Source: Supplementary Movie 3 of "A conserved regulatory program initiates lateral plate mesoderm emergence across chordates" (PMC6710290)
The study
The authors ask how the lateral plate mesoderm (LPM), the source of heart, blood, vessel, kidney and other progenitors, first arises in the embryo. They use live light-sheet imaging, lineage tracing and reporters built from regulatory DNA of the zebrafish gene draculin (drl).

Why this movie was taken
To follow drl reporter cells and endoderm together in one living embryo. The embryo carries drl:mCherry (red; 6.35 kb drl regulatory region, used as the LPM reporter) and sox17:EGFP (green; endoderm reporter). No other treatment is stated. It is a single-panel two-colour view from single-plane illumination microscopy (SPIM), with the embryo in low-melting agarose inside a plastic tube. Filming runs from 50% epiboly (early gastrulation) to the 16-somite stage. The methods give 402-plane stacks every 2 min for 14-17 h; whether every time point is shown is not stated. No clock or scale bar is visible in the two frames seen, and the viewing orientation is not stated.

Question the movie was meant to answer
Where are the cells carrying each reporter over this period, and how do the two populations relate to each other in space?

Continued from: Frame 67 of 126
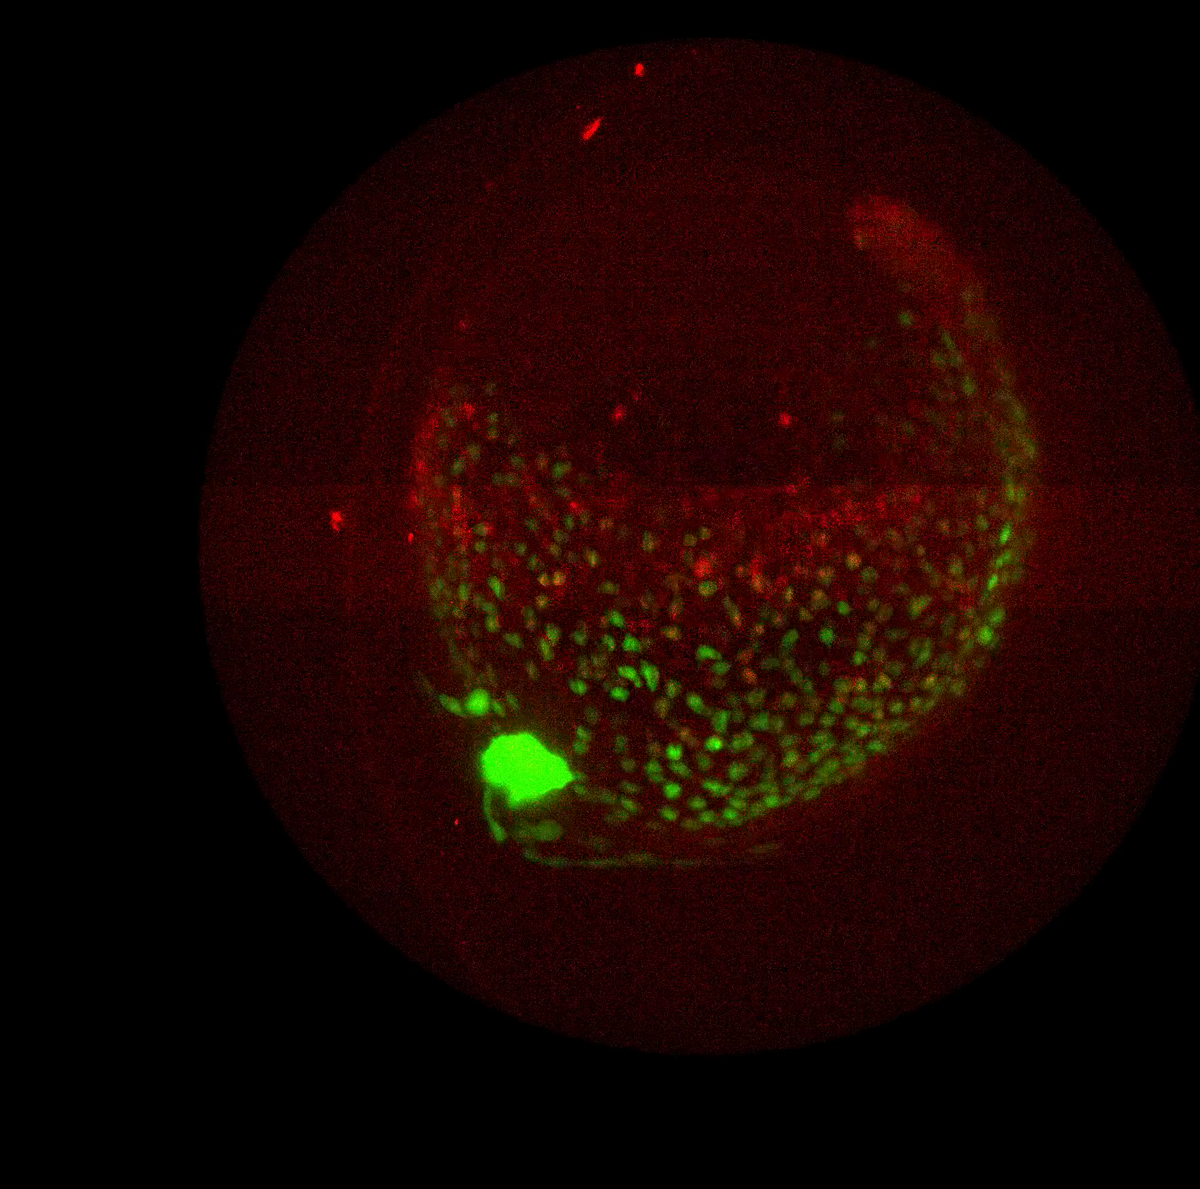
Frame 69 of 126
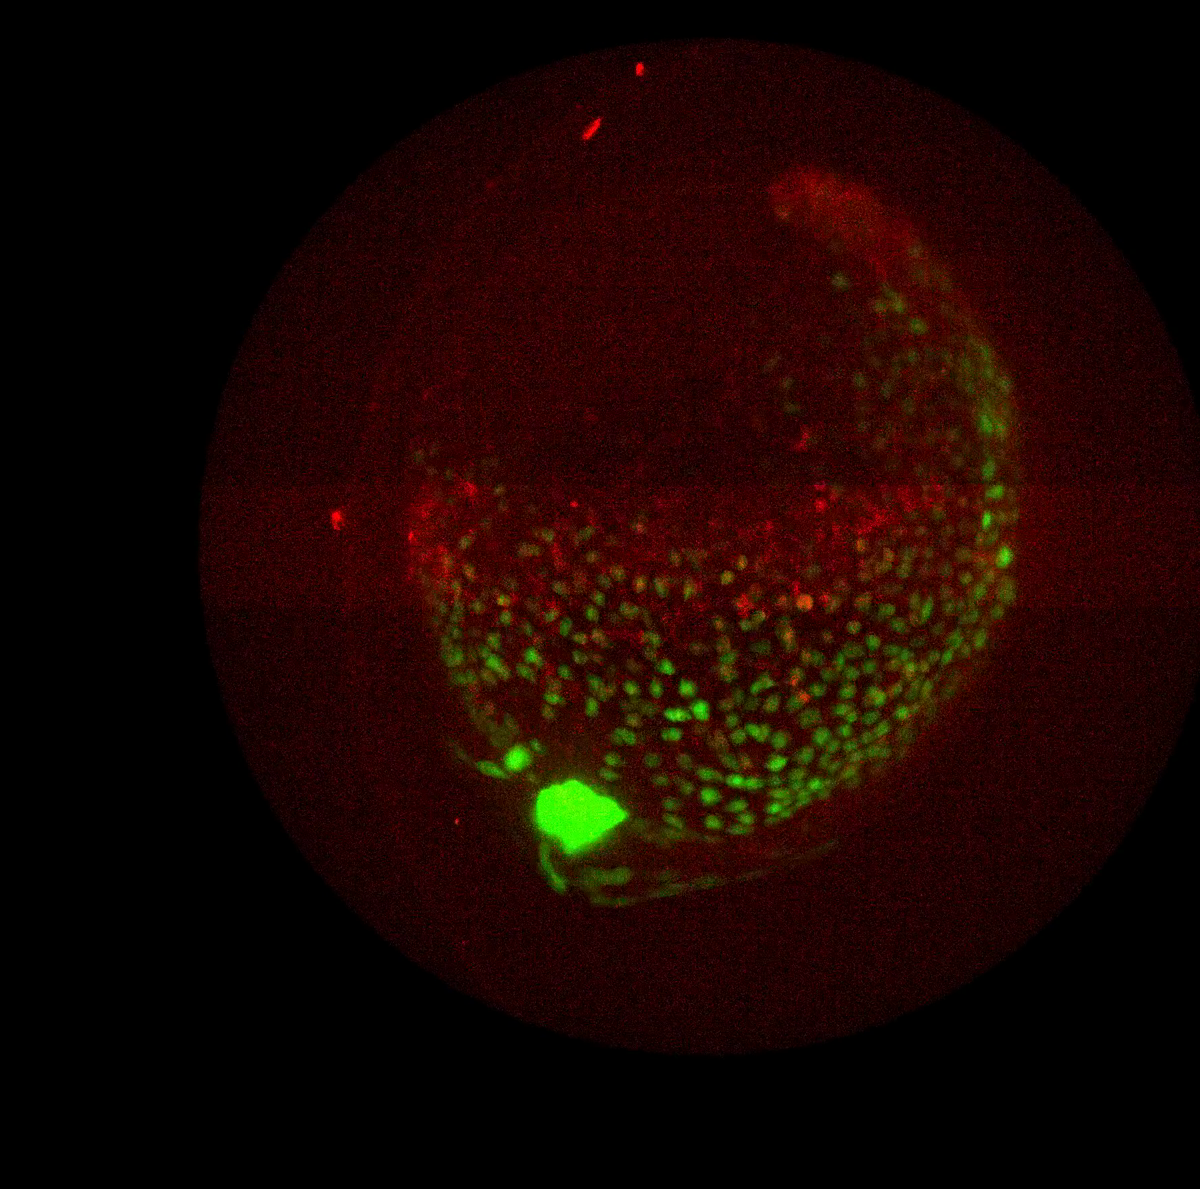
The embryo is still turning, and a dorsalward cell movement rides on top of that turn. The forerunner mass and the drl-rich tip swing through nearly the same angle, fast at first and then about half as fast, so their travel says little about axis extension.

Central cells do more than this turn predicts. Mixed-signal cells and scattered lateral drl cells both shift further toward the sox17-crowded dorsal border, while sox17 cells nearer that border shift less. The more anterior sox17 cells roughly follow the turn alone. Regional convergence explains this better than a rigid roll, though a roll could contribute. The shared movement suggests that endoderm and presumptive LPM converge together, keeping drl-rich cells lateral to sox17-rich ones with mixed-signal cells between.

The drl cells form patches here, so I overstated their consolidation into a band. The stray clump keeps its distance from the forerunner mass, as before.

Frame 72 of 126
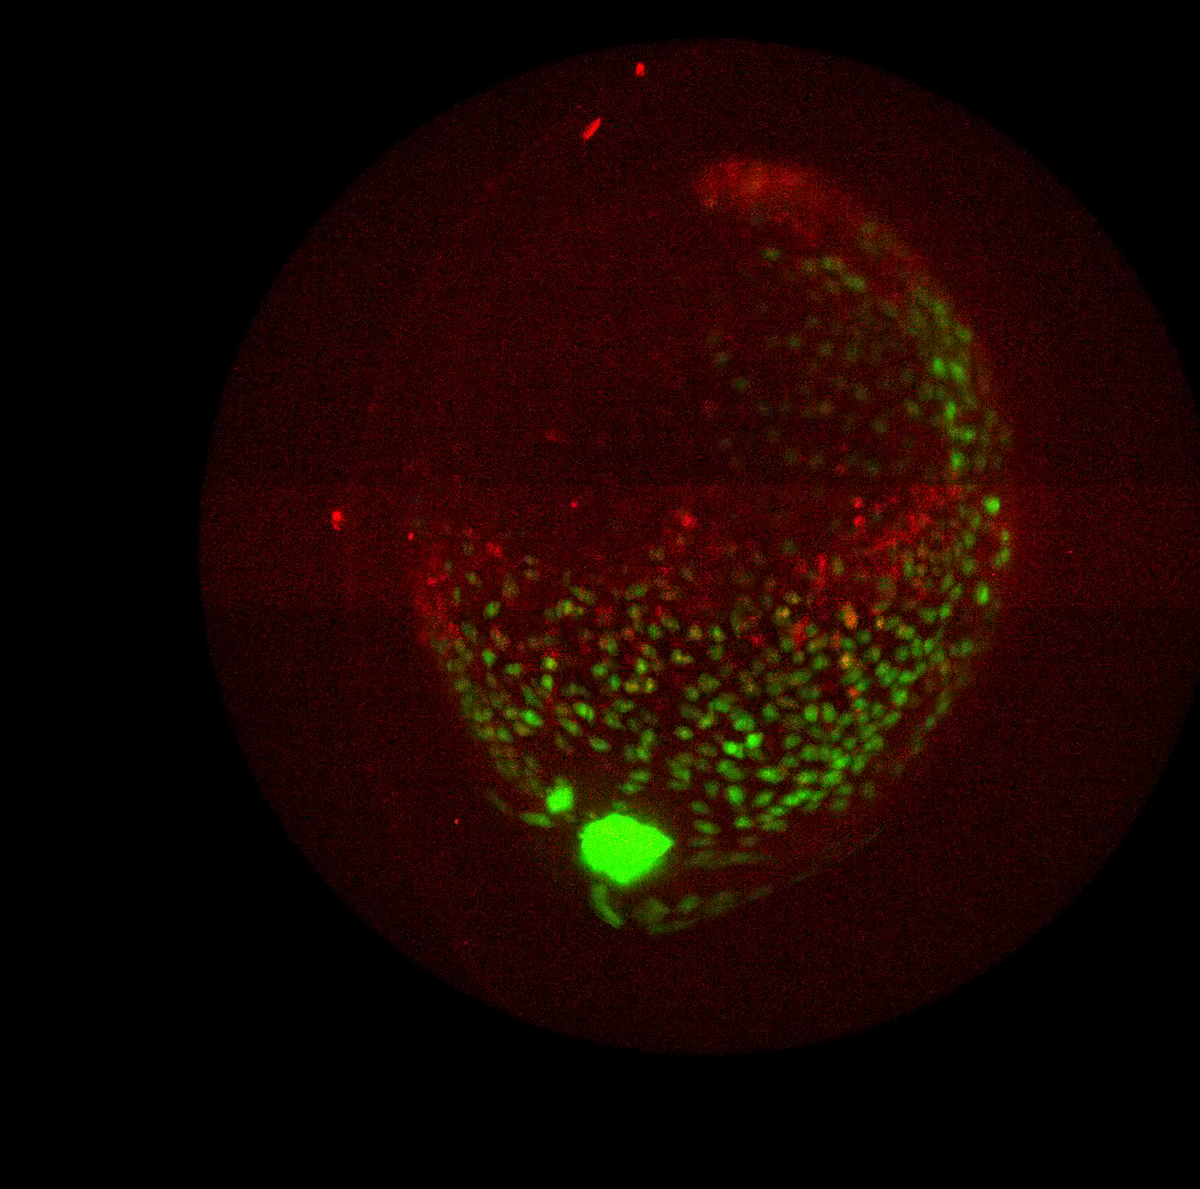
Dorsal convergence continues while the embryo keeps turning at a nearly steady rate. The forerunner mass, the stray clump and a bright sox17 border cell swing through similar angles; the drl-rich anterior tip goes only slightly farther, too little to demonstrate axis extension.

Central cells again exceed this turn. A bright sox17 pair and a strongly mixed-signal cell both move closer to the sox17-crowded dorsal border, and the lateral drl cells follow, leaving more yolk clear behind them. Many central sox17 cells now look spindle-shaped rather than round, suggesting active migration, though a roll of the embryo could add to both effects.

The order holds: drl-rich cells lateral, sox17-rich cells dorsal, mixed-signal cells between. The two populations are therefore probably converging without sorting further. Drl cells remain patchy, with an oblique streak toward the anterior border. The drl cell that seems to appear at the central lateral edge has probably just entered the brighter illumination strip rather than switched on the reporter.

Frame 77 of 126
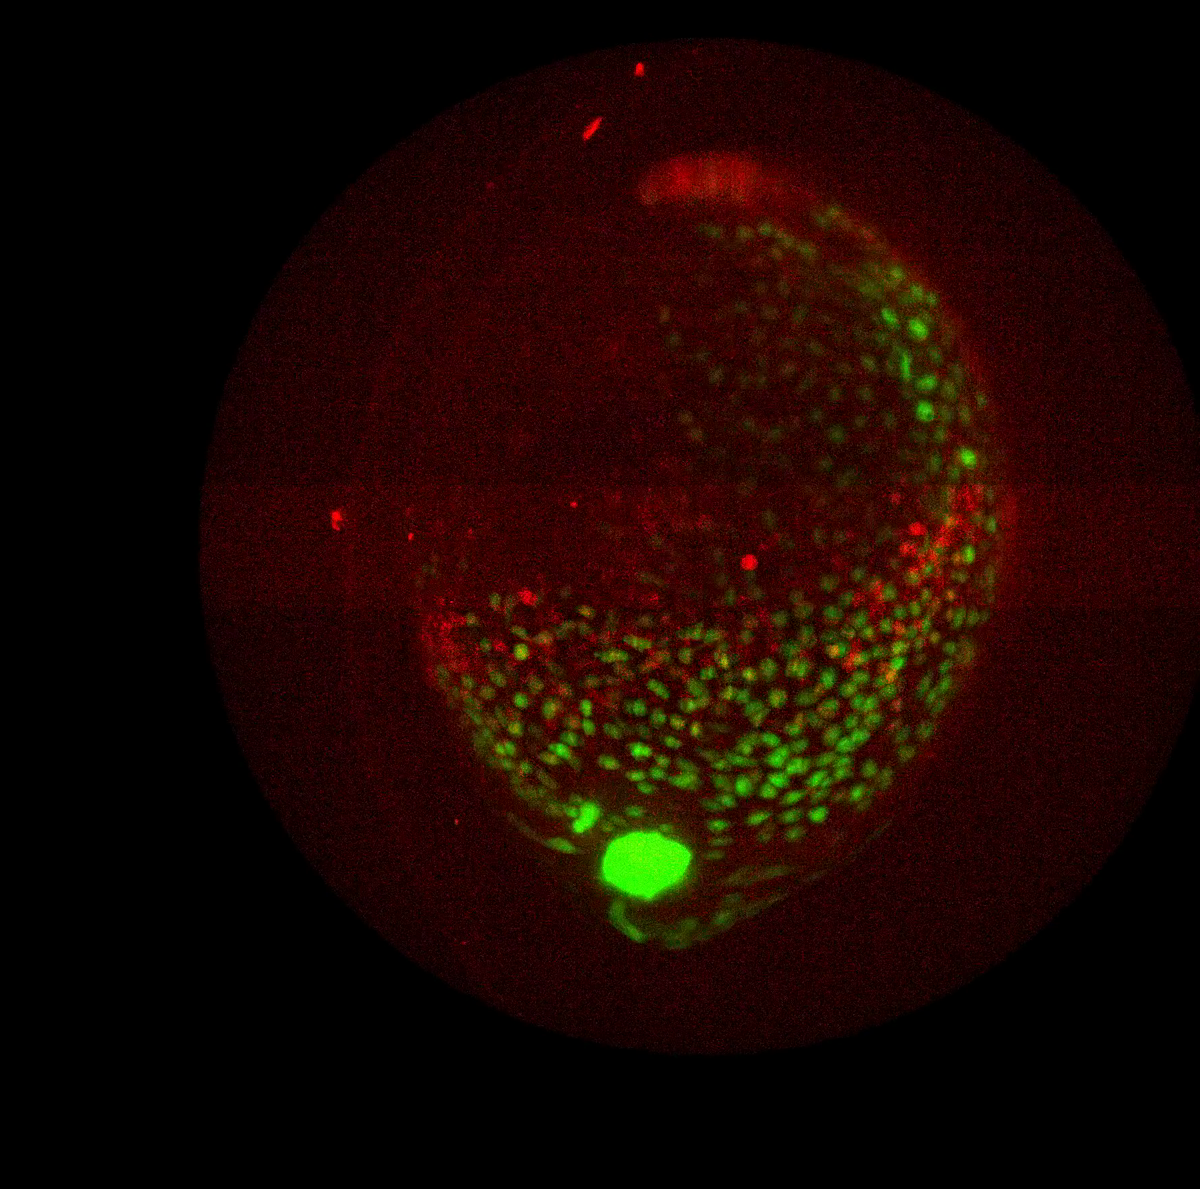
The embryo goes on turning and converging while its axis lengthens only a little. The drl-rich anterior tip, a bright sox17 border cell and the opposite edge swing through roughly 10°, but the forerunner mass only about half that. The mass also shifts outward, so it lags toward the presumed tail end. The tip-to-forerunner separation grows by only about 4°, far less than the steady extension early in gastrulation, and a tilt could contribute.

Lateral drl cells near the anterior border move dorsally faster than their sox17 neighbours and pack into a narrower oblique stripe, continuing posteriorly as mixed-signal cells. This strengthens the case for a consolidating LPM, although depth overlap there remains possible. More anterior sox17 cells move the other way, off the crowded dorsal border, somewhat faster than turning alone predicts, so the embryo may be starting to roll about its long axis.

The isolated drl cell on the cleared yolk also travels dorsally, becoming rounder and brighter. It stays within the brighter strip, so illumination, my earlier explanation, is not enough; rounding for division, dying or better focus could each explain it. The stray clump closes only slightly on the forerunner mass, which smooths into an oval.

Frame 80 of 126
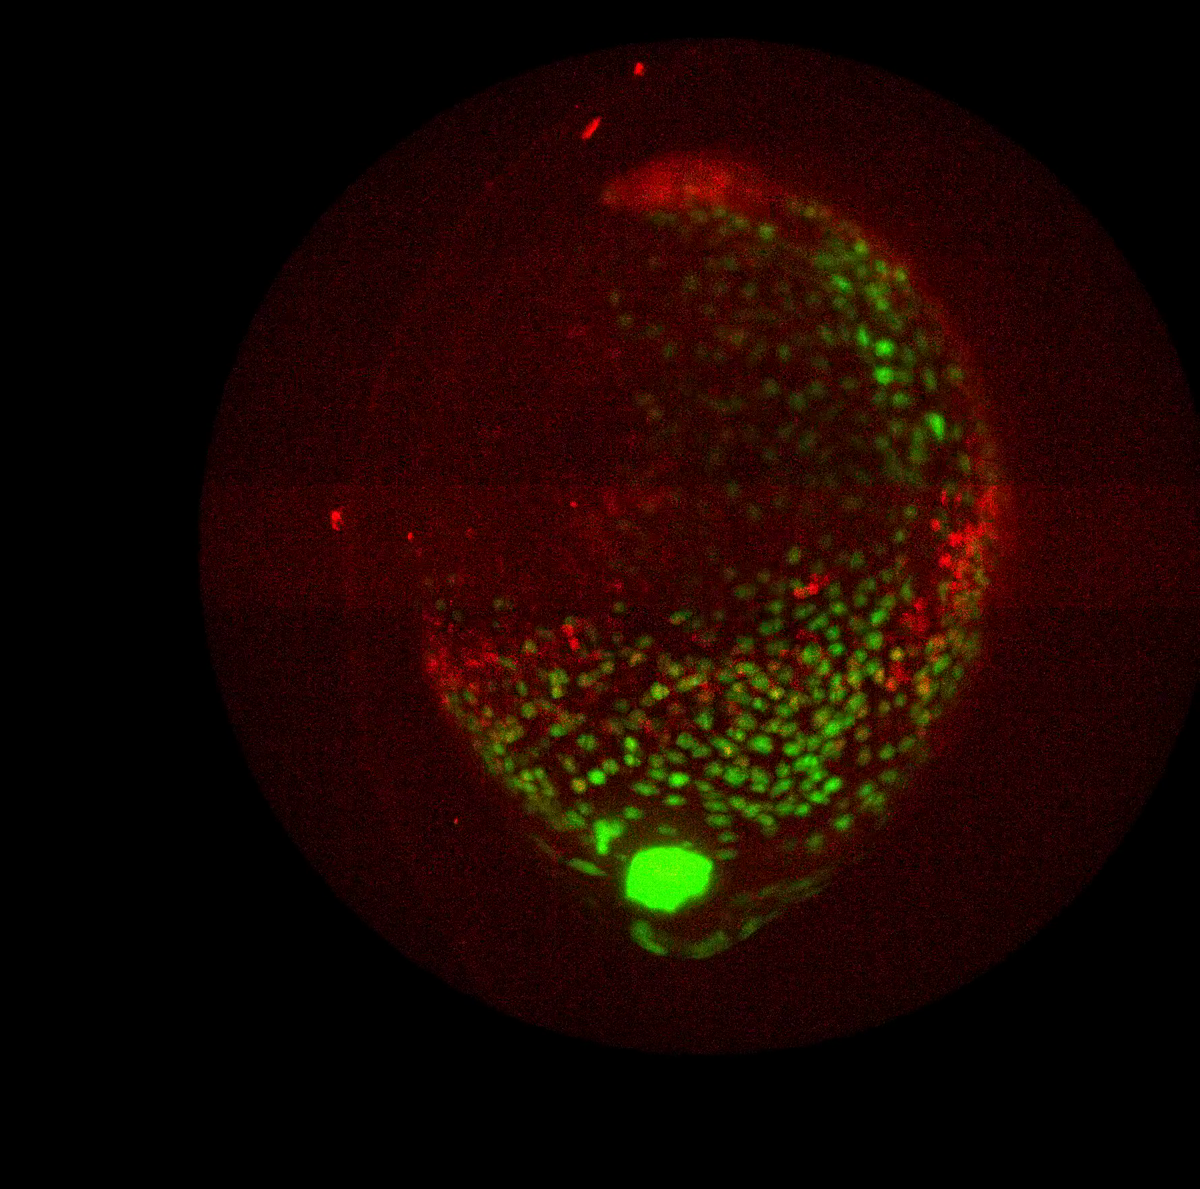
The isolated drl cell has most likely divided. It was round and bright, then became an elongated pair of touching drl-positive bodies, still travelling dorsally together. This favours mitotic rounding over better focus, the alternative I left open. The pair is irregular, with possibly a third piece, so a dying, fragmenting cell is not excluded.

The embryo is probably also rolling about its long axis. Bright sox17 cells along the anterior border shift onto the visible face much faster than the turn of about 4-5° predicts, while the isolated pair and lateral drl cells move the opposite way, toward that border. A roll produces both movements if this see-through view superimposes the near and far sides of the embryo. The sox17-poor strip opening beside the crowded border fits a dorsal midline coming into view.

The lateral drl cells keep packing tightly against the anterior border, continuing posteriorly as a narrower stripe with mixed-signal cells. Many sox17-rich cells now appear lateral to the drl stripe, so my simple order of drl lateral and sox17 dorsal cannot be read directly from this view.

The forerunner mass and drl-rich tip turn by similar angles, adding little evidence for axis extension. The stray clump travels with the mass, still separate.

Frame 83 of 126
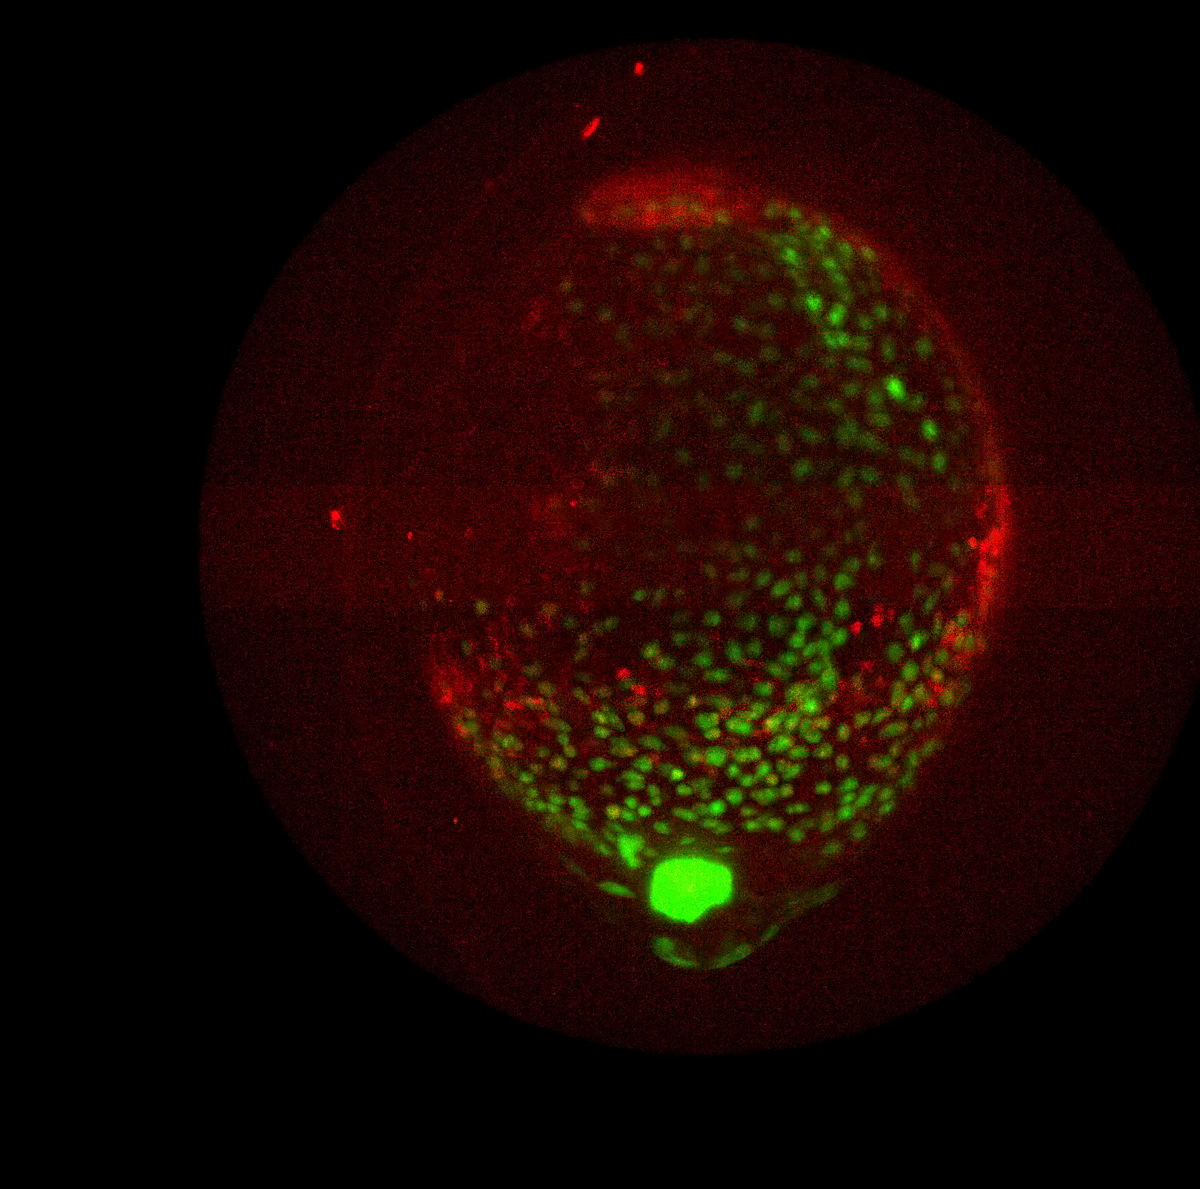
The embryo is rolling, so near- and far-side cells appear to slide through each other. The isolated drl pair lay at the outer edge of the central sox17 cells. It crosses over or under their densest row and appears in a sox17-poor strip beside it. Farther laterally, another drl pair travels the same way. Anterior sox17 cells instead move away from the border that had marked the dorsal side, farther than the embryo's roughly 4° turn predicts. Such opposite movements are what a roll gives when both sides of a transparent embryo are projected together, so the crossing need not mean that drl cells sort through the endoderm.

The first pair's bodies separate as they travel, which fits division, but a third, smaller body persists, so fragmentation stays possible. A mixed-signal sox17 cell also divides: it rounds and brightens, stretches into a dumbbell, and leaves two touching bodies. Cells carrying both signals are therefore still proliferating.

The densest drl cells shift to the embryo's visible edge and look like a narrow band, partly because they are now seen edge-on. The stray clump keeps its gap from the forerunner mass.

